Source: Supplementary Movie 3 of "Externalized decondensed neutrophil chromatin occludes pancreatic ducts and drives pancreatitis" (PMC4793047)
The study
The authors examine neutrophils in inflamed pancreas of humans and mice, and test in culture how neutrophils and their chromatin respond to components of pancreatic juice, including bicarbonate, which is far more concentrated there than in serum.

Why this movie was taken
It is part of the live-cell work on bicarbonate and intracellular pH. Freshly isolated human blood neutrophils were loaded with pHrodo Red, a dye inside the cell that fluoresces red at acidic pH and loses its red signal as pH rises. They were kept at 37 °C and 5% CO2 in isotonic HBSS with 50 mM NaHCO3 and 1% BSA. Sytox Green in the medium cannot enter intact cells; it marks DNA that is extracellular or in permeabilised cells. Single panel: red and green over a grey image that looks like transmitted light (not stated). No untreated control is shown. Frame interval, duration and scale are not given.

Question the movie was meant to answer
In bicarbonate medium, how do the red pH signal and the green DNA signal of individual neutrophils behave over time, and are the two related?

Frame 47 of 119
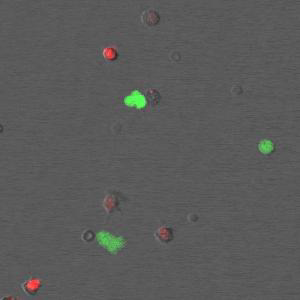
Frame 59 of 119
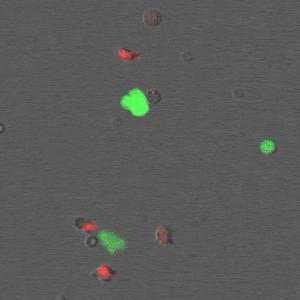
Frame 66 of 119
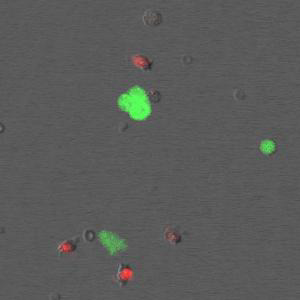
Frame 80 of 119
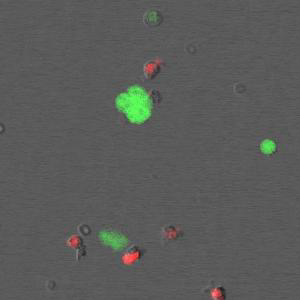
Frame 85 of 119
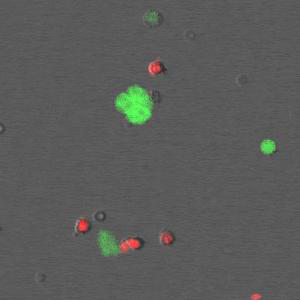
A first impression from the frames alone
Released chromatin expands in stages: a slow start, a delayed burst after about frame 54, then a long slow creep. Seen: the expelled mass changes little from frames 47 to 54, swells strongly by frames 59-65, then widens slowly to the end with a softer, mottled Sytox signal. Inference: free swelling on contact with medium should be fastest at once. A lag followed by a burst suggests that something had to give way first, such as a residual nuclear envelope or lamina, histone crosslinks cut by granule proteases, or a citrullination threshold. Early display saturation could hide part of the first phase, but the outline itself also changes speed.

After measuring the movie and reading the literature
Expelled neutrophil chromatin swells slowly, then fast
In the one expulsion followed (1 cell), the DNA lump pushed out by a neutrophil swelled slowly for about six frames, then about three times faster for about twelve, then crept; a pause after visible expulsion was not seen in the paper's other movies, and its cause is untested.

What cannot be tested comes first. This is one cell in one plane, with no envelope, lamina or protease marker and no raw intensities. The growth curve is seen; its cause is not.

A neutrophil in bicarbonate medium pushes out its chromatin between frames 45 and 47 and leaves a dark remnant. The lump then grows slowly to about frame 53, roughly three times faster in fractional area to about 65, and slowly to the end: 322, 377, 832 and 1414 pixels at frames 47, 53, 65 and 119. The breaks agree across three thresholds, and a single smooth relaxation fits far worse than a sigmoid. The other expelled mass stays near 460 pixels through the burst. So the first reader's description holds, with limits: the early phase is slow, not still; the creep is partly a softening edge; and both neighbours brighten or enlarge slightly at frames 52-54, a small field-wide step that cannot produce the later growth but warns against reading the break to the frame.

Did something give way? This nucleus was already Sytox-positive some 35 frames before expulsion and had grown little, so exposure to the medium did not begin at frame 47. My first analysis suggested that lobes yielded in turn, but with a moving centroid the difference shrinks to 1-2 frames. That removes most of the support for local ruptures. Turning or flattening of the mass remains possible.

Other movies do not repeat the pause. In Movie 2, 15 of 15 usable cells (67 red objects) burst and then creep, fastest 0-2 frames after dye entry. In Movie 1, 2 of 3 measured cells show slow then fast growth, but inside the cell, where area and staining are mixed. Movies 4 and 5 are unusable for this.

The source paper prints this cell as stills every four minutes, showing the growth without describing or plotting it; Figs 3 and 4 and Supplementary Fig. 8 hold no single-cell time course. Neubert and colleagues described phased swelling with lamina rupture and a membrane barrier before release. Expelled chromatin elsewhere keeps nuclear shape without a lamin B1 coat, so lobes do not prove an envelope.

I read this as known chromatin swelling under fading restraint, about 60% likely. What is left as new is one post-expulsion growth curve. Volume imaging of many expulsions with a lamin or membrane marker would decide.

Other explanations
1. A specific barrier giving way outside the cell (envelope, lamina): 18%. For: a sharp rate change near f53. Against: growth before it is not zero; lobes start within 1-2 frames after centroid correction, without a clear local rupture; expelled chromatin in another system keeps nuclear shape without a lamin B1 or membrane coat (PMC7387414).
2. Geometry: the mass turns, settles, flattens or crosses the focal plane: 18%. For: a single plane, a 3 px centroid shift, a small field-wide step at f52-54 and a ring-contrast change at f60-62. Against: the other expelled mass stays at 458-476 px through the burst; the outline grows in all directions. Volume was not measured, so this is not excluded.
3. Saturation or threshold effect: 4%. Against: same timing at three thresholds and at half-max.
4. Within the best account, protease cutting, citrullination, histone loss and ion exchange cannot be told apart.

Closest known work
Nearest, opened: PMC6138659, Neubert 2018. Same: phased chromatin growth driven by swelling, lobed shape kept early, lamin B1 rupture at expansion onset, a membrane that halts growth until it bursts. Differs: their phases precede release in PMA-treated cells, and they say the phase after release has no determinable end point. Left as new: a growth curve after expulsion, in bicarbonate, from one cell.
PMC7387414 (opened): expelled chromatin keeps nuclear shape, about 10 times enlarged, no lamin B1 or membrane coat; protein-free trigger; no growth curve in the passages read.
PMC5145884 (opened): bicarbonate/CO2 and pH promote NETs with live imaging; no post-expulsion area kinetics in the passages read.
PMC7132277 could not be opened. PMC6817590 and PMC8899566 seen in search only.

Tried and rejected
- Single-exponential, exponential-plus-linear and power-law growth.
- Saturation or threshold artefact; duplicated frames.
- Lobe-by-lobe release with a 3-4 frame delay: withdrawn, 1-2 frames after centroid correction.
- Neighbour sizes in checks for the round cell and lower mass: boxes misplaced, replaced by a check.
- Claim that Movie 1 cell L swells at once: withdrawn, it has a slow phase before.
- First Movie 2 tracker replaced by backward Hoechst-or-propidium tracking. Its filters exclude 52 of 67 objects and discard very abrupt changes.
- Movie 1 first burst (window misplaced, zeros), late top event (unclear) and drifting event: not used.

